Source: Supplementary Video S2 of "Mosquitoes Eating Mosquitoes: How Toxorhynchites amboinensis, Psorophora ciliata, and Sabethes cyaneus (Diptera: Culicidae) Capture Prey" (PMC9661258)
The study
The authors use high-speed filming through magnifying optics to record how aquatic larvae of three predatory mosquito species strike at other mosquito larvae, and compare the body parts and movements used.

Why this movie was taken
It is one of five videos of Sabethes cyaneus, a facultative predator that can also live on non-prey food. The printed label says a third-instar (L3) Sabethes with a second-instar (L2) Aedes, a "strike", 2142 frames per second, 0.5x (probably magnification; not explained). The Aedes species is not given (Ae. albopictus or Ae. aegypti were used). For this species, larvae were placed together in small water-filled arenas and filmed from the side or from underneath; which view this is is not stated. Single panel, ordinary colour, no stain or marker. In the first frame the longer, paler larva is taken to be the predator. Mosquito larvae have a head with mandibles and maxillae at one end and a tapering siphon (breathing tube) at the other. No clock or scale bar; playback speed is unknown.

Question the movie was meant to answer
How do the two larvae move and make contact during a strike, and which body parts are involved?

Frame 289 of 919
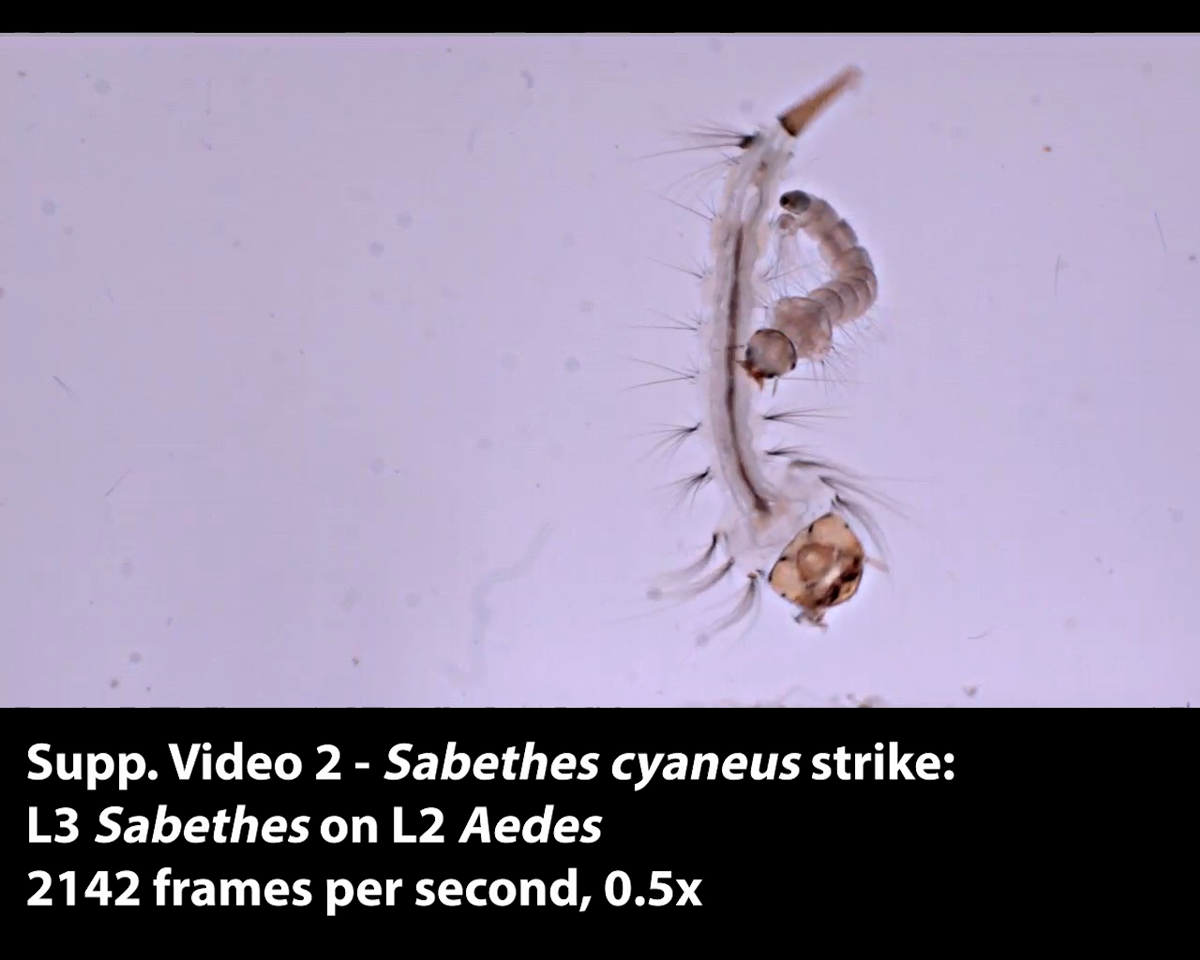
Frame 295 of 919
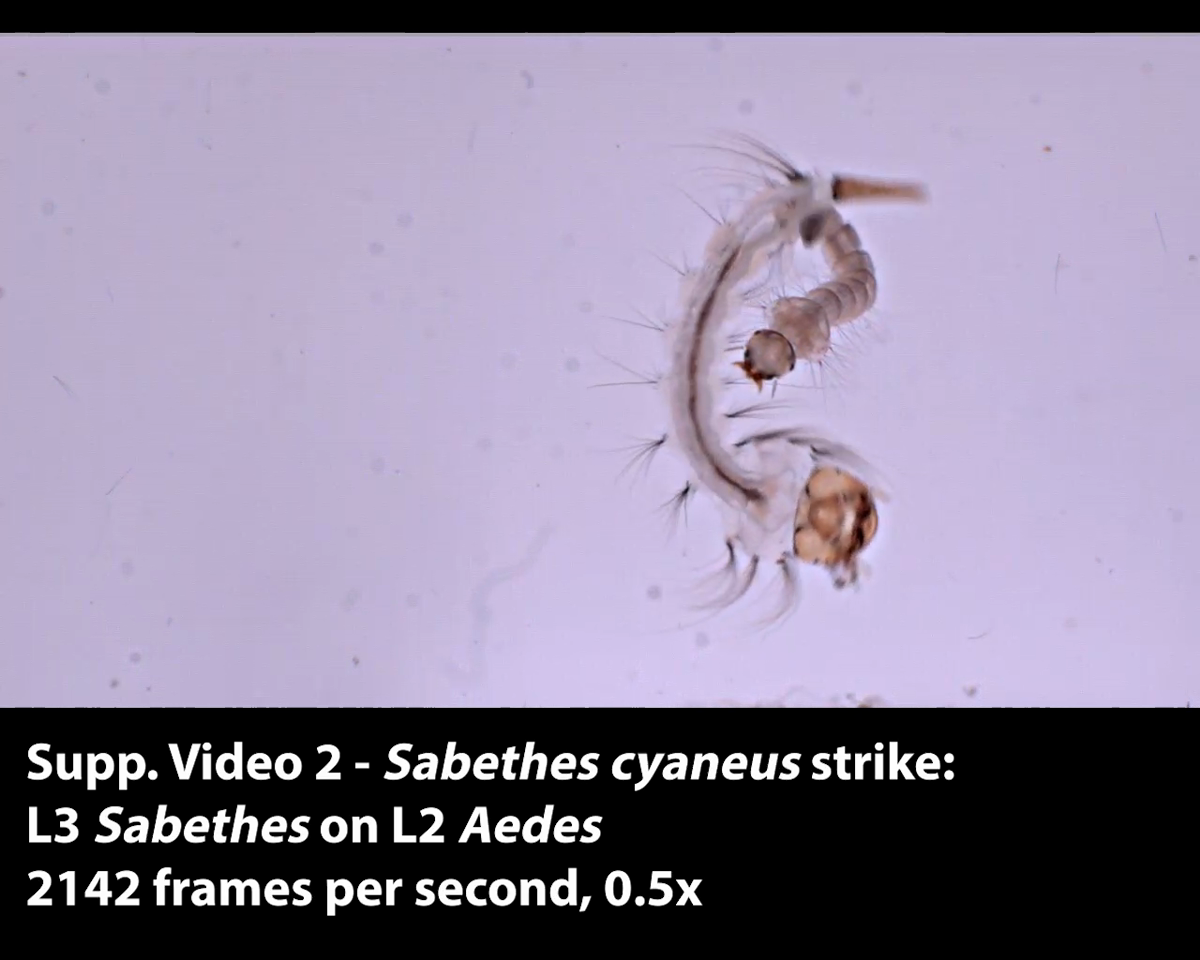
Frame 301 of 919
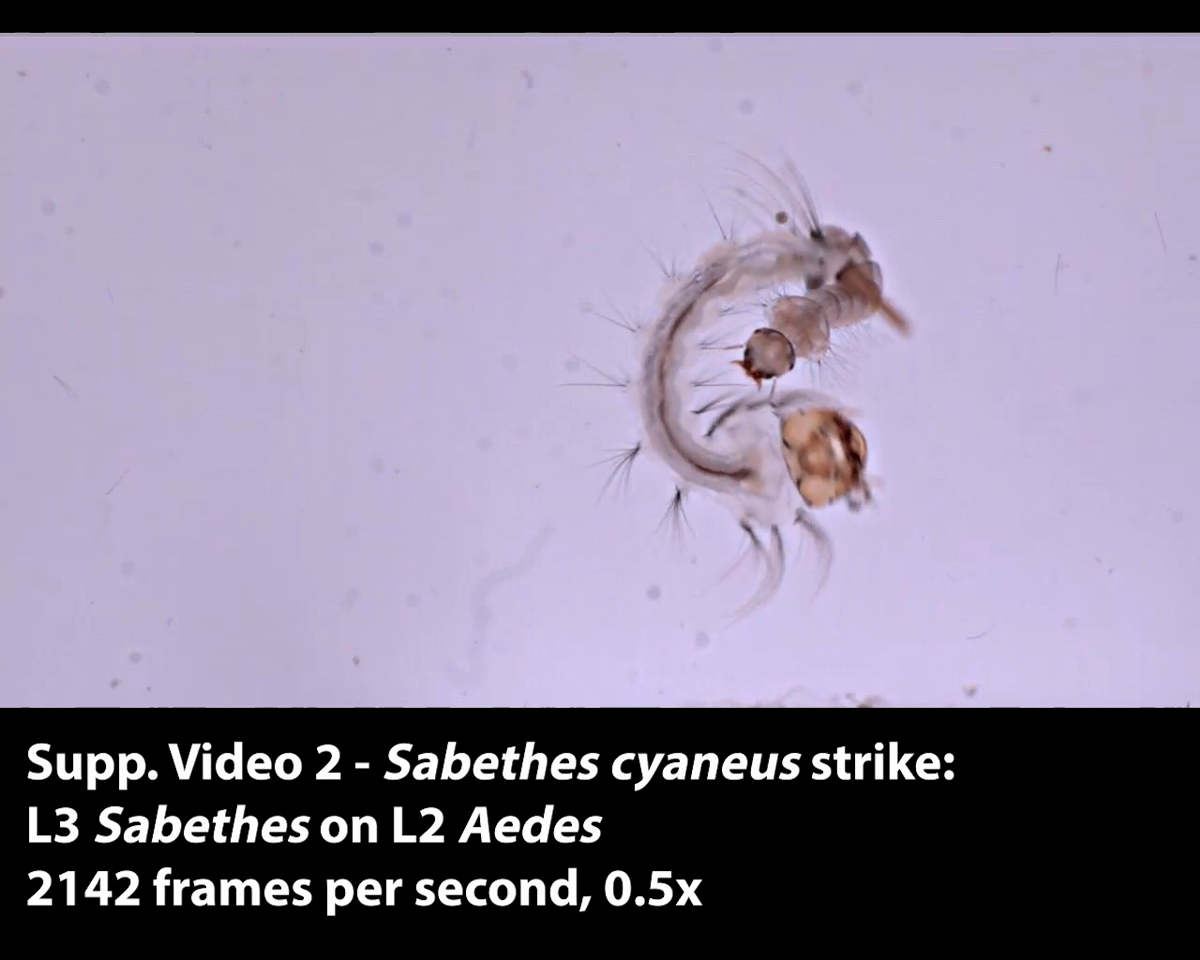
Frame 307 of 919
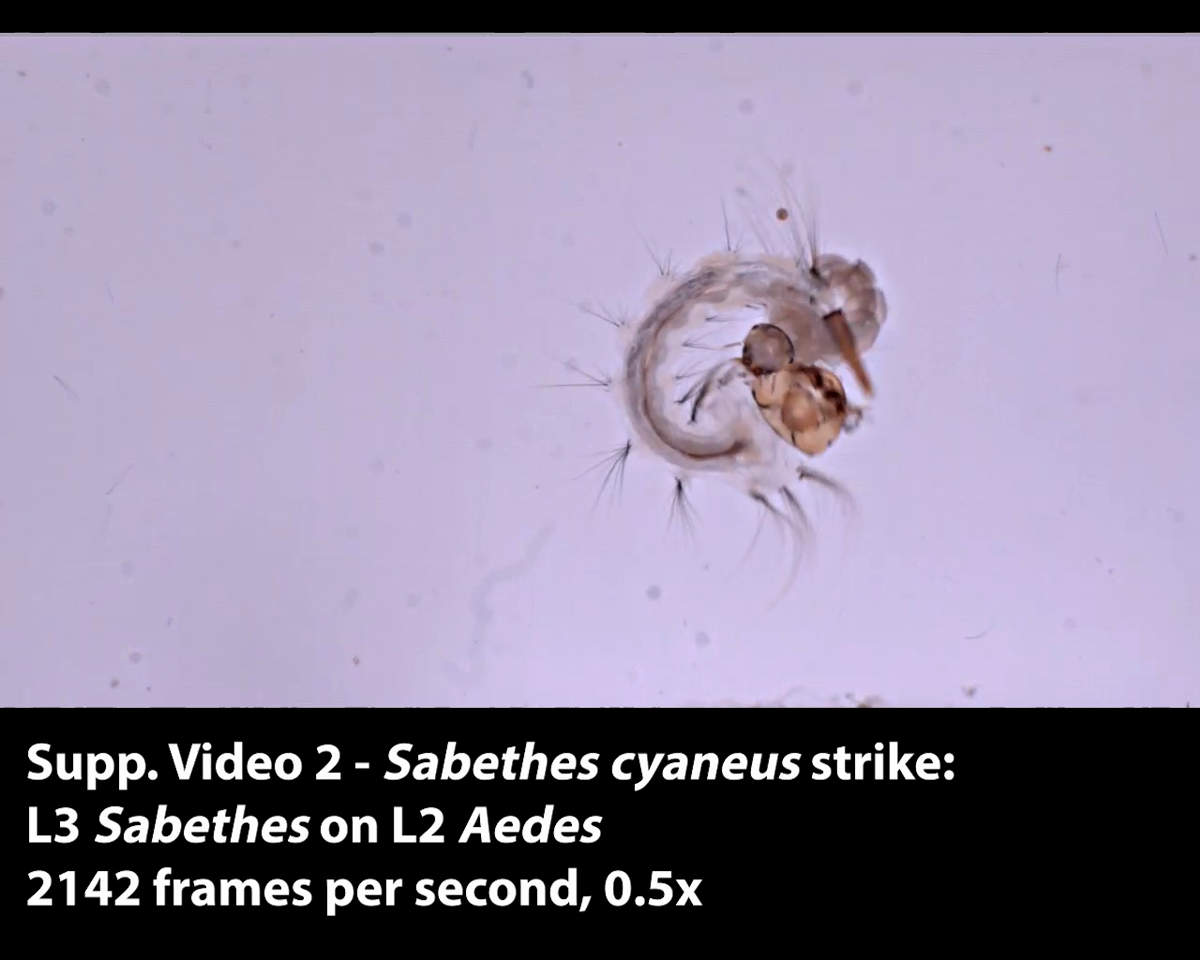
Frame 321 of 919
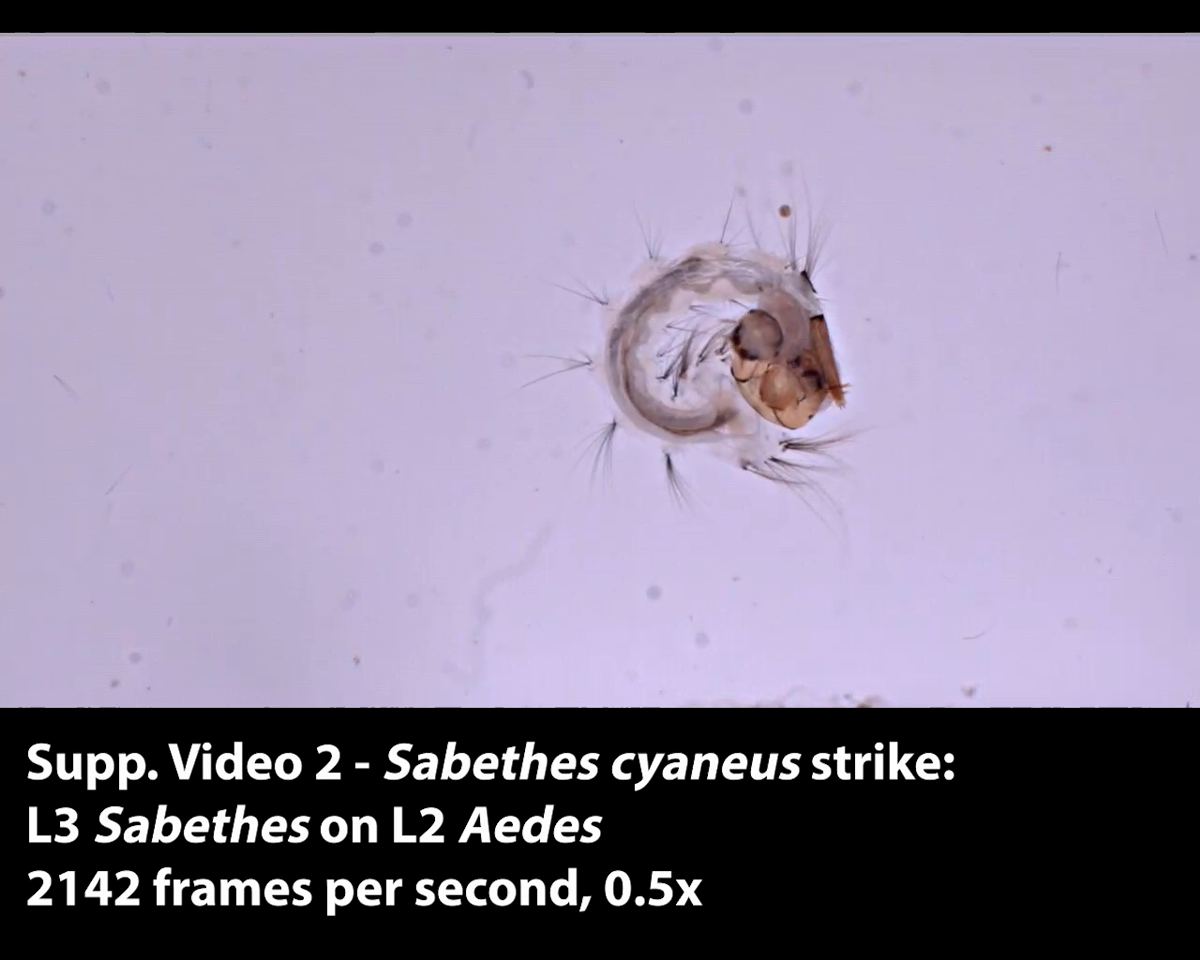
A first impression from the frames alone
The predator's tail sweeps the prey toward its mouth, so the strike closes from both ends. Seen: siphon and head swing to the same side together. The last abdominal segments cross the prey before the head arrives. The prey's rear abdomen then shifts headward with the predator's tail, while the prey's head hardly moves. Inference: the breathing-tube end acts as a prey-handling limb, so a small-mouthed facultative predator can capture prey lying beside its abdomen, far from its jaws. The prey could instead be curling itself, and one view cannot separate touch from depth overlap.

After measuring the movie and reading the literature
Mosquito larva hooks prey with its breathing tube
A predatory Sabethes mosquito larva arches its body so that its tail end and breathing tube pull a neighbouring larva toward its open jaws, which is the capture method the source paper itself announces.

Direct touch and any benefit to capture remain untested: each clip is a single view, and no movie shows a strike with the tail disabled. What can be seen supports the first reader, and the source paper already says it.

In this clip the Sabethes larva's head and tail swing to the same side together from about frame 285. Its last segments overlie the Aedes' rear by about frame 295, and its head reaches the prey at about 305-309. No splice or repeated frame was found.

The main doubt was self-curling. I tracked the prey's dark siphon through the whole pre-strike period, including its own curl: its fastest movement was 2.8 px per frame. Just before the strike it was drifting away from the predator's head. As the tail arrived it reversed and moved headward at up to about 10 px per frame, in step with the predator's last segment from 295 to 301, while the prey's head moved only a few pixels. That is hard to explain as ordinary curling, though an evoked startle is not strictly excluded. The lockstep rests on three frame intervals, and the first small reversal came just before visible overlap, so water pushed by the tail may contribute.

The arch of tail and siphon appears in 5 of 5 Sabethes strikes. Clear prey displacement before the jaws arrive appears in 2 of 5: this one and S4, where the prey's trunk bends into an S exactly at the siphon. S1 is consistent, but the jaws arrive in the same interval; S3 and S5 cannot be decided. A Toxorhynchites clip shows only a head strike, but its prey was held and its tail out of frame.

This is the source paper's headline result for the species. The abstract describes 'scooping of prey with axially pointed siphons'; the Results say the siphon 'hooked the prey larva and pulled it to the head', with Videos S1-5 cited for snaring; Figures 2 and 3 show and draw it. The Discussion makes the functional point that the siphon and body arch enlarge strike range. Figures 1 and 4 concern mouthparts and prey search. Three searches showed no separate account.

What is left is tracked speeds for one strike and a weak hint that the tail base pulls first here. S4, where the shaft does the bending, argues against that as a rule. Interest is therefore low.

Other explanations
1) Prey curls or escapes by itself. For: it was curling beforehand. Against: direction reverses and speed exceeds every pre-strike value; S4 bend sits at the siphon. An evoked startle at that instant is not excluded. About 4%. 
2) Depth overlap without coupling. Against: speeds match in S2, local bend in S4. About 1%. 
3) Water dragged by tail and bristles moves the prey with no touch. For: first small reversal at near-touch. Against: sharp local bend in S4. About 3% as the sole cause; plausible as a contributor. 
4) Tracking or encoding artefact. Against: visible by eye across kept frames. Under 1%.

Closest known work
PMC9661258 (opened; source paper) is the nearest: same species, same movie, same mechanism, same functional argument. Left over: only tracked prey and tail speeds for one strike. It cites Van den Assem 1959 for maxilla clasping in Tripteroides (not opened; known only through). PMC10164139 (not opened, abstract opening only): Toxorhynchites splendens feeding rates, no tail mechanism in the opening shown. Three searches showed no other siphon-hooking paper.

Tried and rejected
Splice or repeated-frame artefact. Self-curling, tested against all pre-strike prey-siphon speeds and direction. Colour segmentation of the predator siphon merged with its head from about frame 307 and was not used. Prey-head matching after contact (score at or below 0.51) not used. Prey-siphon track points from 307 are the predator's saddle and were discarded. S3 and S5 re-examined at full scale: prey displacement not separable from prey movement or hidden, so not counted.

